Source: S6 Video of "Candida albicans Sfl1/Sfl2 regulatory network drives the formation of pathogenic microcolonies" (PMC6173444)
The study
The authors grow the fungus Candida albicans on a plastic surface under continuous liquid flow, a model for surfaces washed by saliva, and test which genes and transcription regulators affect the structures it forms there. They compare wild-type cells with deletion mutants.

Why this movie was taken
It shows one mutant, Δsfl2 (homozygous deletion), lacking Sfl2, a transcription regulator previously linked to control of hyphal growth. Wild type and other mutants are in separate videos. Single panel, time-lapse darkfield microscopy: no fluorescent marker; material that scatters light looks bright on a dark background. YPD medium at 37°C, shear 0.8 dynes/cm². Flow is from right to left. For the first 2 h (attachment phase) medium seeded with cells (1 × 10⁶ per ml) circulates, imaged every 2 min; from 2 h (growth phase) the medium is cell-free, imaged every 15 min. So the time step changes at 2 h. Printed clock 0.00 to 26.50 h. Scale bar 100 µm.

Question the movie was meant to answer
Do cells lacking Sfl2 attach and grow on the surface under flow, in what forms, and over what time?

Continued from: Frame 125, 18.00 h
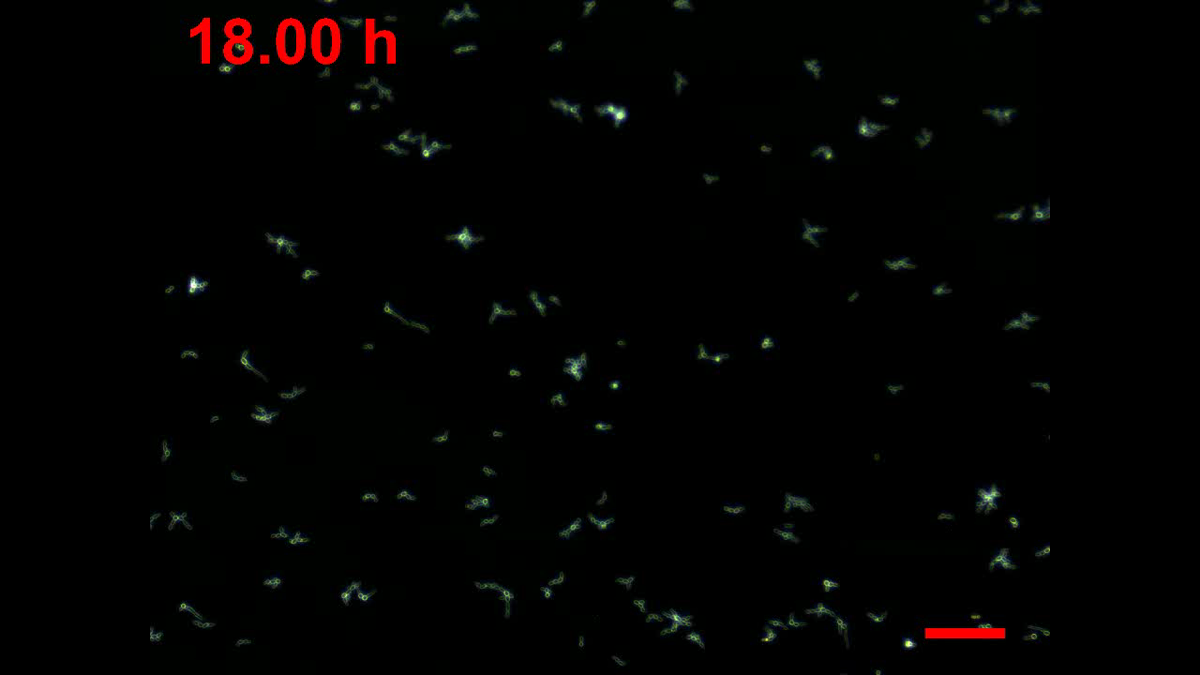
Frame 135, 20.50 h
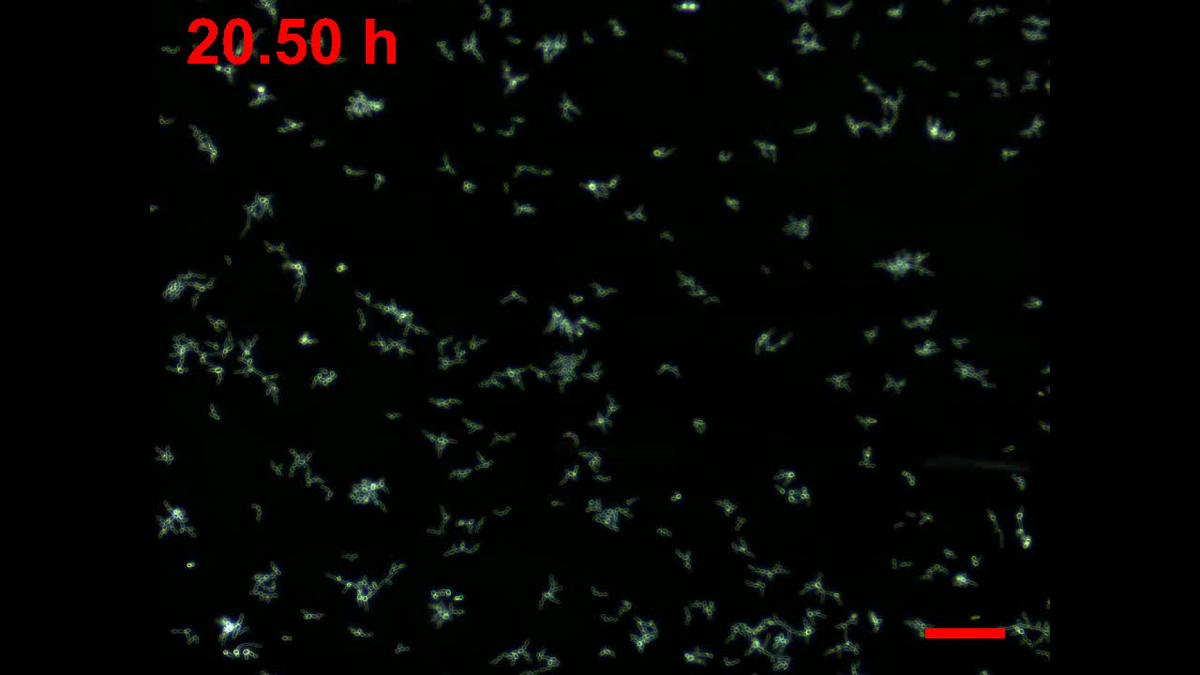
Δsfl2 cells are now rebuilding faster than they are stripped, with growth and capture reinforcing each other: groups rise by about half, to roughly 150 if close neighbours are counted together, and many are larger. The central cluster and the X-shaped group near the downstream edge kept their sites and became dense, many-celled clusters. Streaks of passing cells persist, consistent with continued seeding from growth upstream.

Filaments still form, but budding increasingly takes over. The long germ-tube cell near the downstream edge lengthened until about 19.25 h, then carried rounded cells along its sides and end, becoming a branched chain by 20.50 h. Some could be captured, but their steady appearance favours budding. Losing Sfl2 may therefore weaken maintenance of hyphal growth more than its initiation; Sfl2 was reported as needed to maintain hyphae at high temperature [PMC3744398].

Turnover comes in bursts about an hour apart. The heaviest loss fell between 19.00 and 19.25 h, when about a third of the groups and a fifth of the covered area went. A further burst by 20.00 h removed much of a large cluster near the upstream edge and most of another downstream, but about eighty small groups landed, so numbers rose. Neighbours now touch in places, but bare surface still separates most groups.

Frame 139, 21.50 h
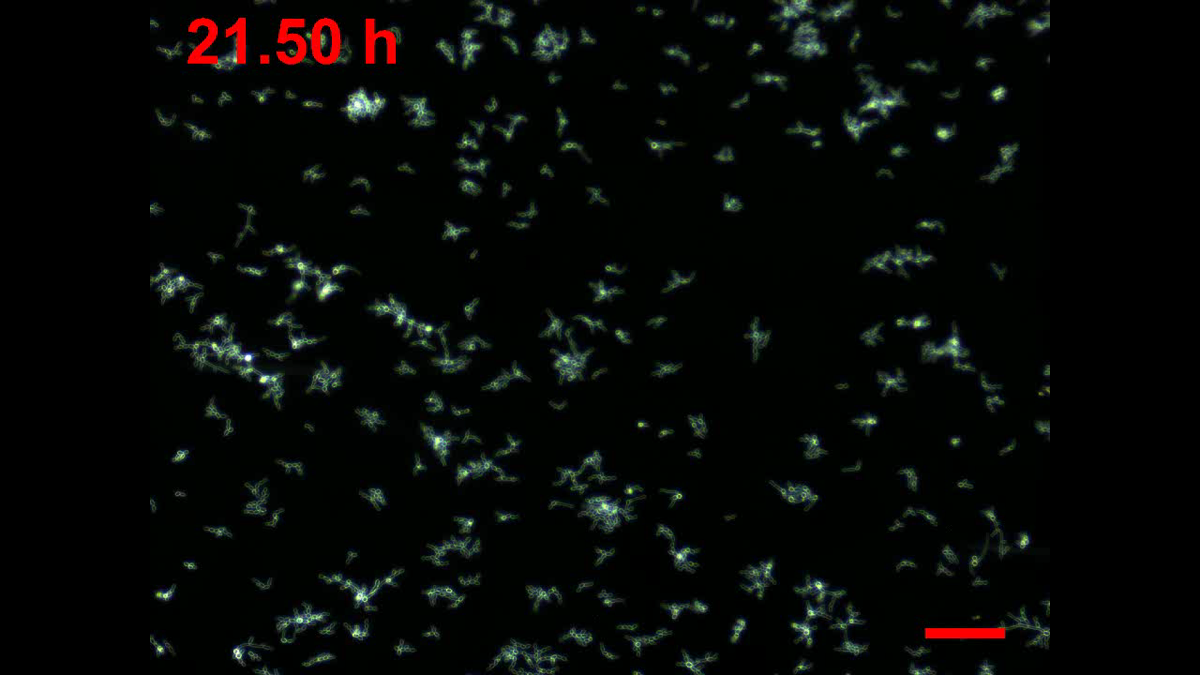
Δsfl2 colonisation is still open-ended, with another mass detachment followed by recolonisation and growth. Little moves until 20.75 h. By 21.00 h several dense clusters toward the downstream side have gone, along with much of the linked group at the lower edge near the scale bar, while many ready-formed groups occupy new sites. Because nearby clusters held, a flow disturbance probably broke the weaker attachments or cell-cell bonds.

From 21.00 to 21.50 h most groups stay put. The cluster below the centre, already larger by 21.00 h, remains dense, and several smaller groups thicken modestly, consistent with budding plus capture. Defocused bright cells on the downstream network suggest cells landing or growing above the base layer.

Some groups also lose cells: a filament near the downstream edge sheds most of its rounded companions but remains attached. Short budded chains still dominate, and bare surface separates most groups, so there is no continuous mat.

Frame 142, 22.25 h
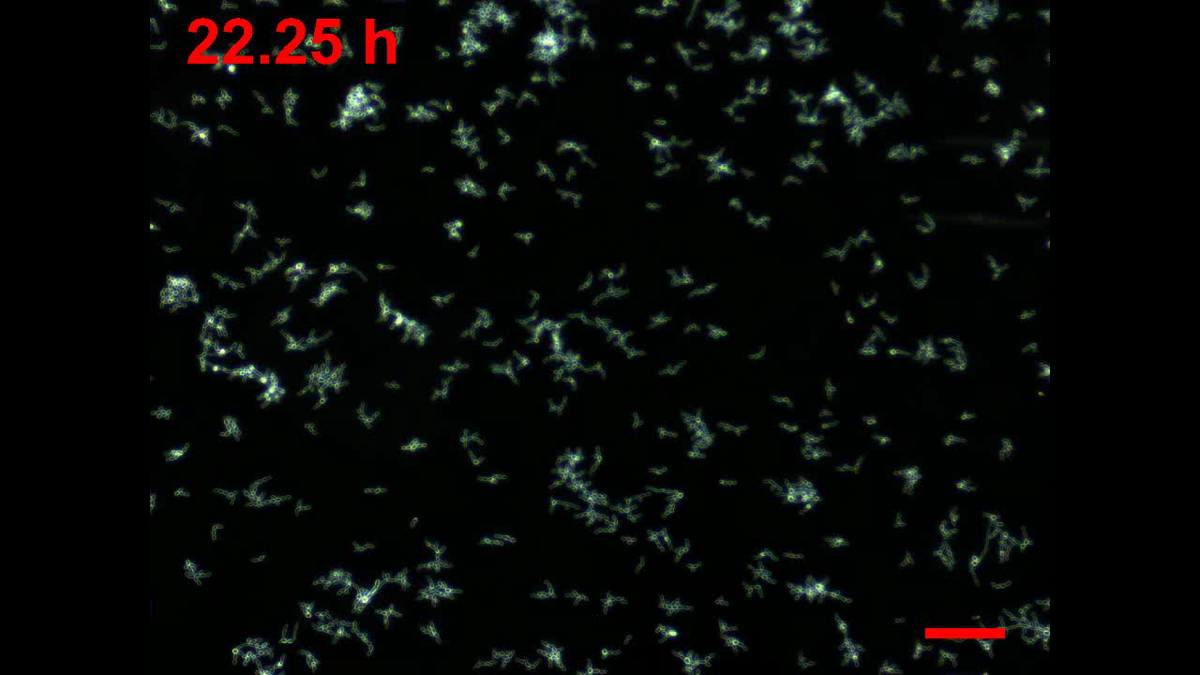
Δsfl2 colonies are again trading established mass for new settlers, mostly in one burst. By 21.75 h, the X-shaped group right of centre, the elongated group upstream and several clusters in the lower half had gone, while many short chains had landed ready-formed on bare ground. A smaller exchange followed by 22.00 h, then almost everything held. Passing-cell streaks at 22.25 h fit continued seeding from upstream.

The dense cluster below the centre broke down into an open network of linked chains, and the downstream network lost much of its middle but kept an arc of attached cells. This partial loss suggests that cell-cell cohesion fails as well as surface adhesion, so shear can strip colonies without removing their base.

Where colonies hold, mass accumulates: top-edge clusters have enlarged, partly by sudden capture, and the rosette in the downstream half has spread gradually, consistent with budding. The filament near the downstream edge has regained rounded companions. Short budded chains still dominate, with no continuous mat.

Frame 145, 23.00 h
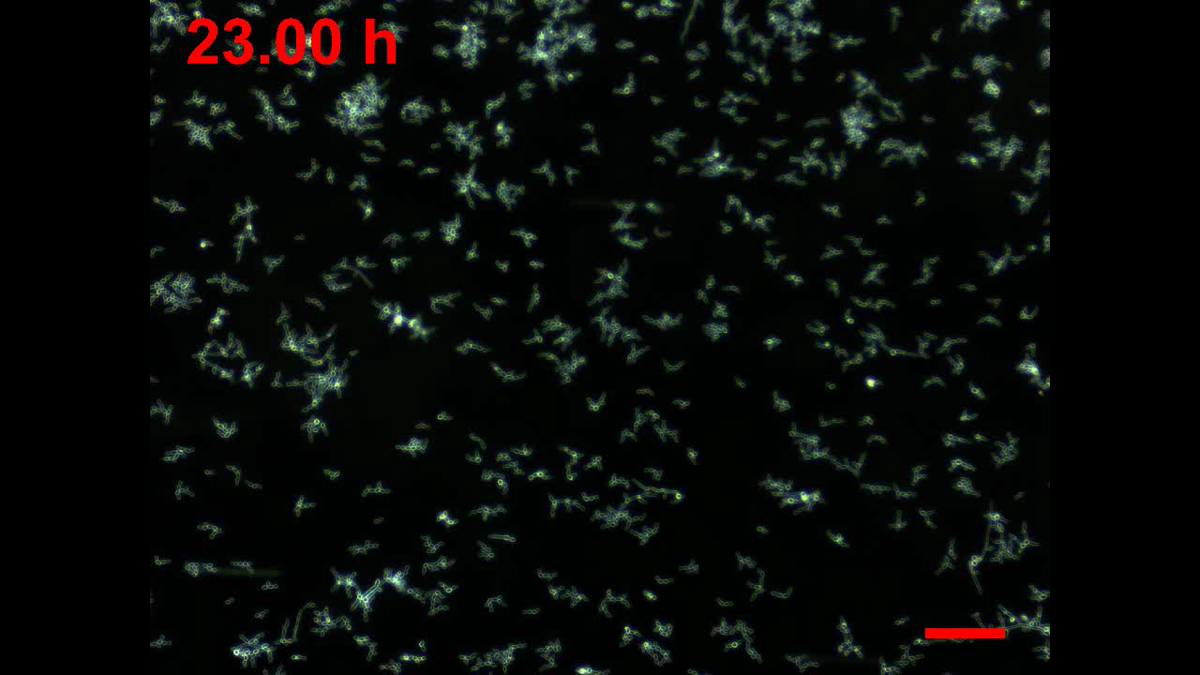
Δsfl2 colonies again shed established mass and are quickly reseeded, while the anchored survivors grow. By 22.50 h the open network below the centre lost its upper part, the network at the centre broke up, and several clusters elsewhere disappeared. Many short chains had landed ready-formed on cleared ground by 22.75 h, as the downstream arc lost most of its bright upper cells. Almost everything then held to 23.00 h. A base layer often survives, again pointing to weak cell-cell cohesion.

The dense clusters along the upper side spread. The downstream rosette persists and is nearly joined to its neighbour, probably through budding plus capture.

Some cells also sustain polarised growth: a filament near the lower downstream corner lengthens steadily from roughly 25 to 45 µm, another at the top edge also extends, and one above the rosette extends modestly. My suggestion that losing Sfl2 weakens hyphal maintenance therefore cannot apply to every cell, though short budded chains still dominate and no continuous mat has formed.

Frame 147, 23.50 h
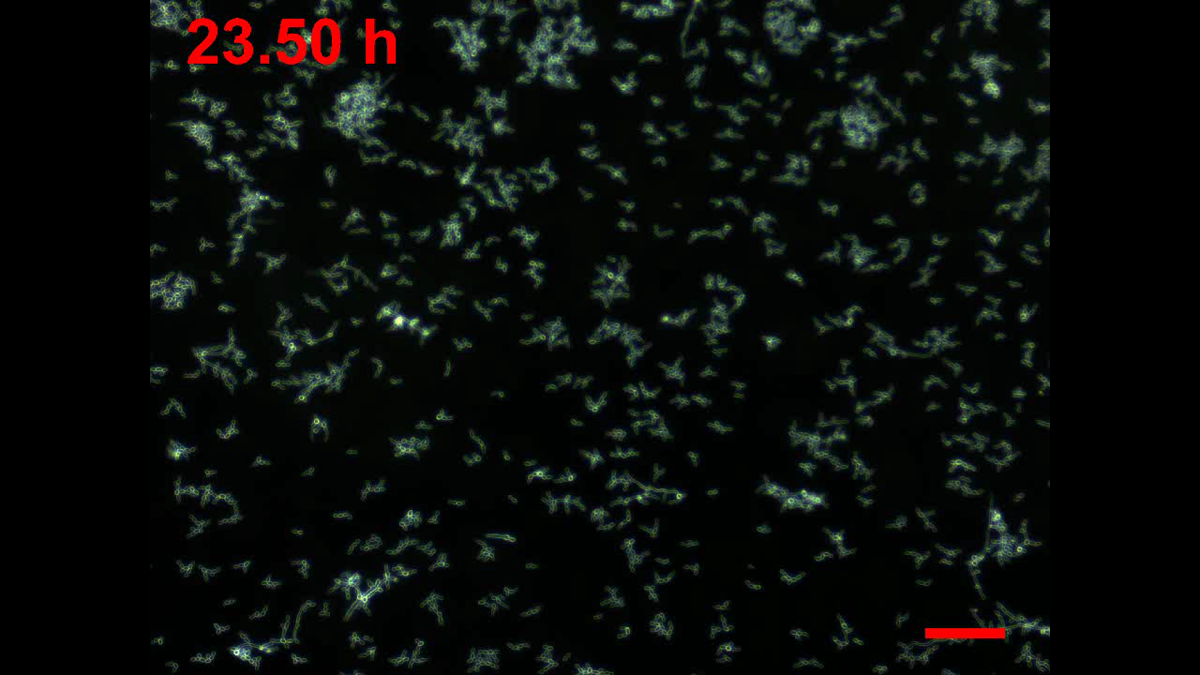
Δsfl2 colonies are being thinned and rebuilt together, with losses and landings across both 15-minute steps rather than in one burst. The downstream rosette lost much of its bulk by 23.25 h, then flattened into an open row of chains; its neighbour lost bright cells by 23.50 h. Both keep an attached base, again suggesting that outer cells are shed more readily than the surface layer.

The dense upper downstream cluster gained a bright lobe by 23.25 h as the curled group just upstream shrank to a remnant. That group may have slid against the cluster, but the lobe was gone by 23.50 h, so capture onto a colony can be brief.

Other colonies gain: the upstream-half cluster becomes broad and rounded, a top-edge cluster fills in, and the central one thickens, consistent with budding plus capture. Short chains occupy newly bare sites. The lower downstream filament persists with little clear lengthening, so polarised growth is not uniform. There is still no continuous mat.

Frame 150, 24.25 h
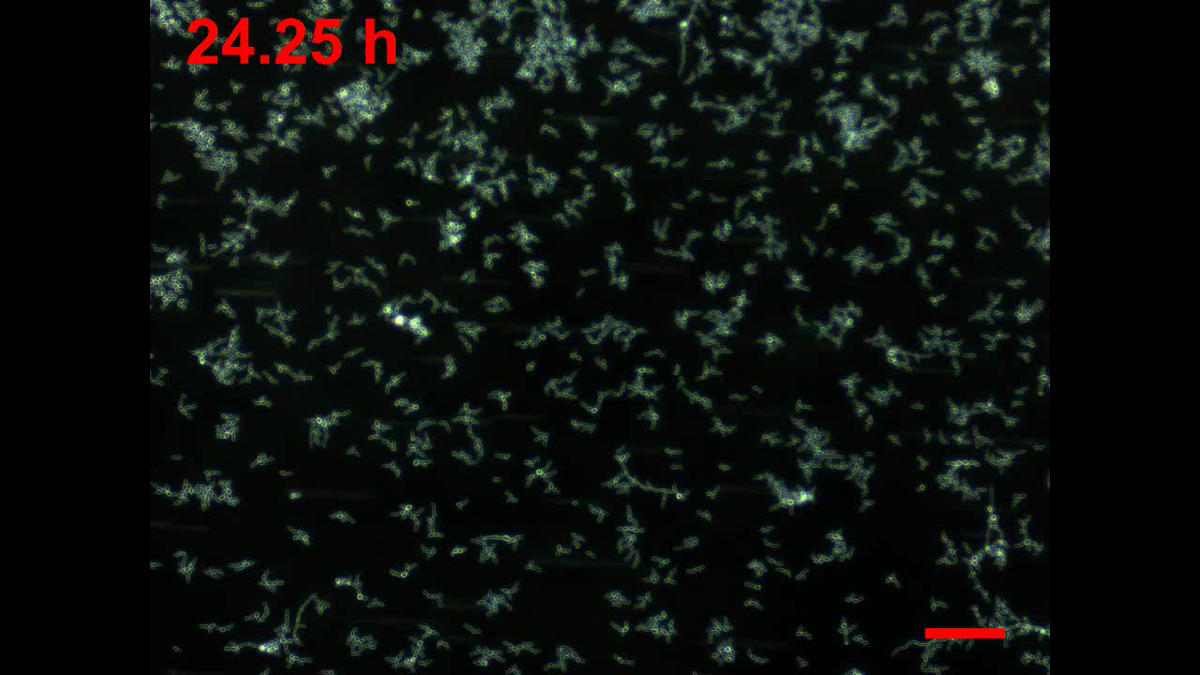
Δsfl2 colonies spend the first half hour holding and growing, then lose mass and are reseeded in another burst between 24.00 and 24.25 h. Until then most groups thicken in place. By 24.25 h the V-shaped cluster in the lower downstream half is reduced to a few cells, the network below the bright downstream clump breaks up, and the central cluster leaves only a short chain. Many short chains have landed ready-formed on cleared ground, while abundant streaks of passing cells suggest shedding upstream, probably during a shared flow disturbance.

Not all mass is fragile: the bright clump persists and thickens, and the top-edge colonies spread toward one another, although the rounded upstream-half cluster becomes irregular.

Hyphal-like growth also continues. A filament in the lower central region lengthens steadily from roughly 40 to 60 µm, and the top-edge filament extends by 24.00 h. Filamentous cells therefore remain capable of sustained elongation without Sfl2, but they are few among short budded chains, and bare surface still separates most colonies.

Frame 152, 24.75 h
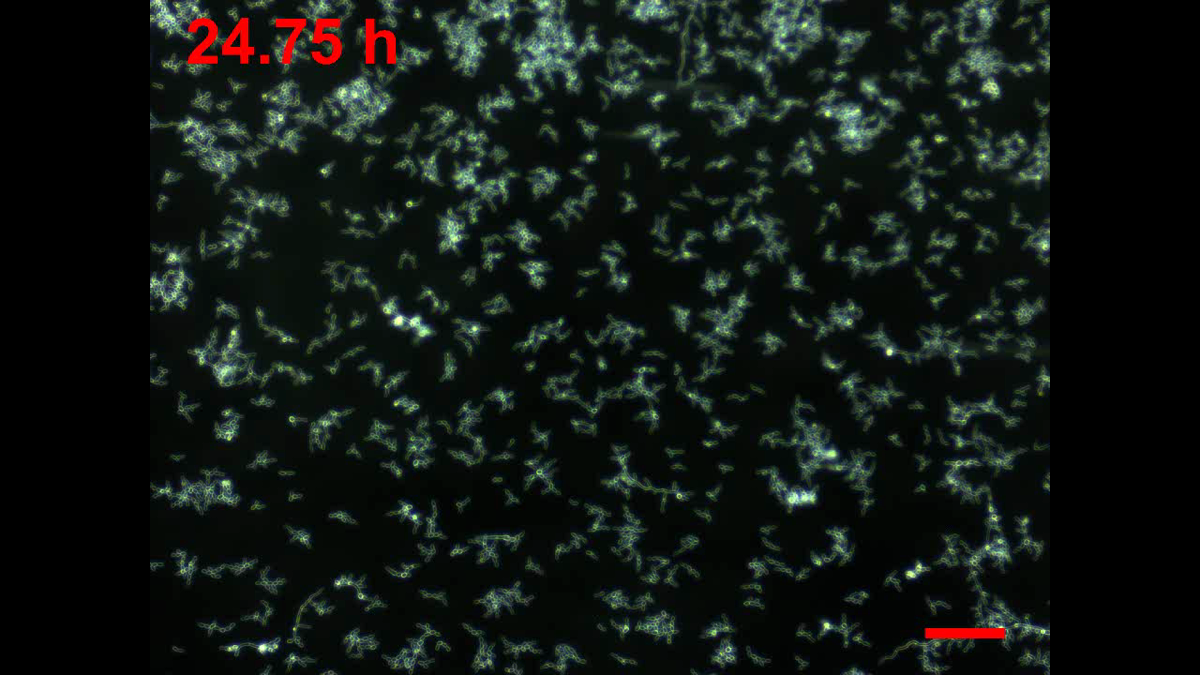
Δsfl2 colonies have returned to holding and growing after the 24.25 h burst. Nearly all groups keep their sites through both steps, and passing-cell streaks become scarce by 24.50 h, supporting a brief shedding episode. Survivors, including short chains that had just landed, thicken gradually in place. The branched group below the centre fills in around a curved filament, now roughly 100 µm long from its round mother cell, and nearly meets the short chain below it, while top-edge colonies and the rounded upstream-half cluster become denser. This even, modest gain over half an hour fits budding.

Capture adds less: a bright pair lands near the scale bar by 24.50 h and holds, and a curved group appears ready-formed upstream of centre by 24.75 h.

Loss is local. The clump beside the lower downstream filament loses cells, but the filament itself stays. That filament and the lower central one lengthen little, although the latter gains rounded cells at its downstream end, probably buds or captures. Biomass is therefore growing mainly as budded chains on a few filaments and many short groups, with bare surface still between colonies.

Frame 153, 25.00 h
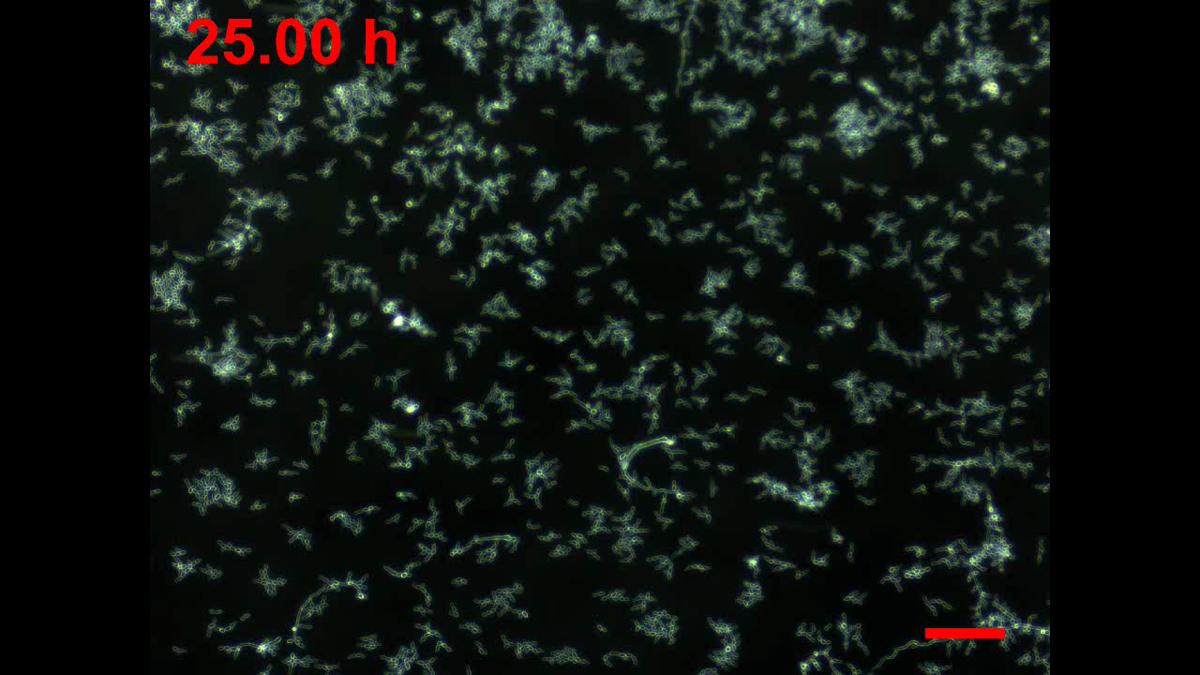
Δsfl2 colonies have slipped back into fast exchange after half an hour of holding, so the last note caught only a lull. Many small groups have gone and others sit ready-formed on bare ground within 15 minutes, too fast for budding. The dense colonies along the top edge on the downstream side have thinned, and the bright pair of clumps upstream of the scale bar's left side has lost much of its raised mass but kept attached chains, again pointing to weak cohesion among the outer cells.

The clearest arrival is a pair of parallel filaments, about 65 µm long, now lying against the curved filament below the centre. Growth could not produce them in 15 minutes, so they were probably carried in and snagged there. Some Δsfl2 cells elsewhere therefore probably made long filaments too. The curved filament itself has a free end beyond the snag and measures roughly 120 µm.

The rounded upstream-half cluster and the downstream-edge colonies hold and look compact. The filaments already attached also remain, and the top-edge one reaches slightly further, though it may have straightened.

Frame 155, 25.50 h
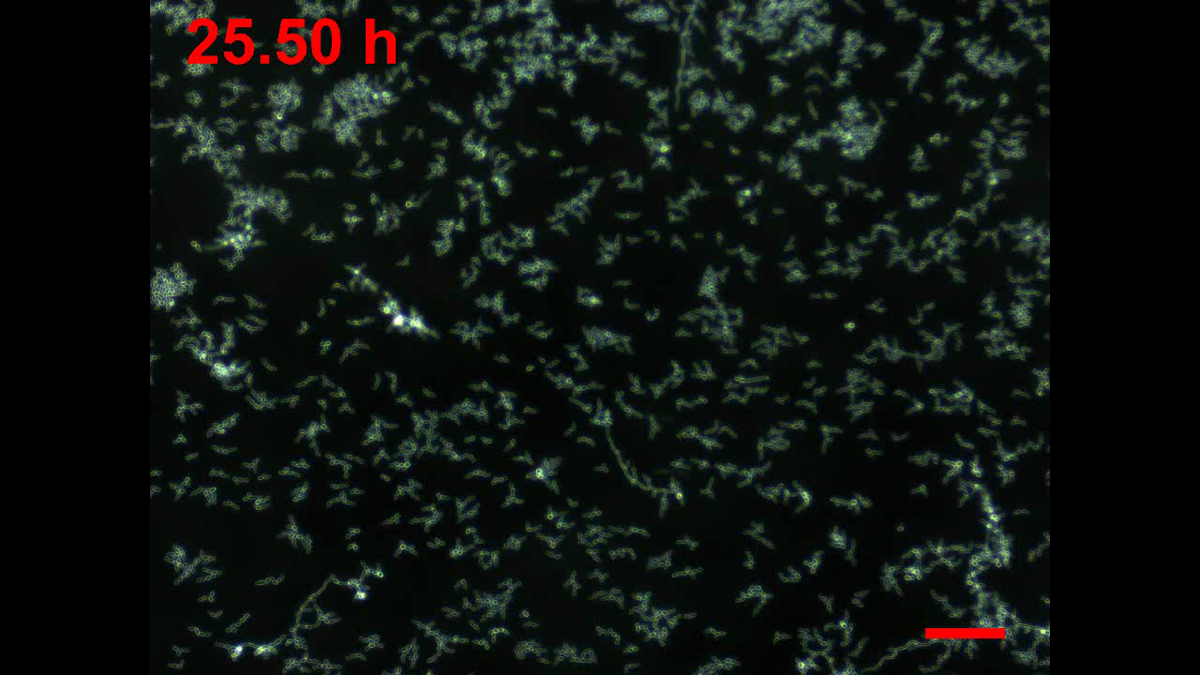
Δsfl2 colonies keep exchanging cells through both 15-minute steps, leaving many short budded chains and fewer compact colonies. By 25.25 h the rounded cluster near the lower downstream edge has broken up, and the cluster right of centre in the lower half has lost most of its mass. New short chains lie ready-formed on bare ground, many aligned with the flow, so capture again outpaces local budding.

The snagged parallel filaments hold at 25.25 h but detach by 25.50 h, so long filaments can also attach only briefly. The curved filament that held them stays and keeps extending: its path from the round mother cell to the cluster its free end now meets is roughly 150 µm, with short side cells along it. The lower central filament is gone, whereas the top-edge one advances by a further 18 µm or so, a rate near that of hyphae in other work [PMC7643834]. Sustained tip growth is therefore possible without Sfl2, but only in a few cells.

The rounded upstream-half cluster loses its compact outline by 25.50 h. The upper downstream cluster becomes denser, and the bright clump below it gains a linked chain. Growth and capture therefore continue without a continuous mat.

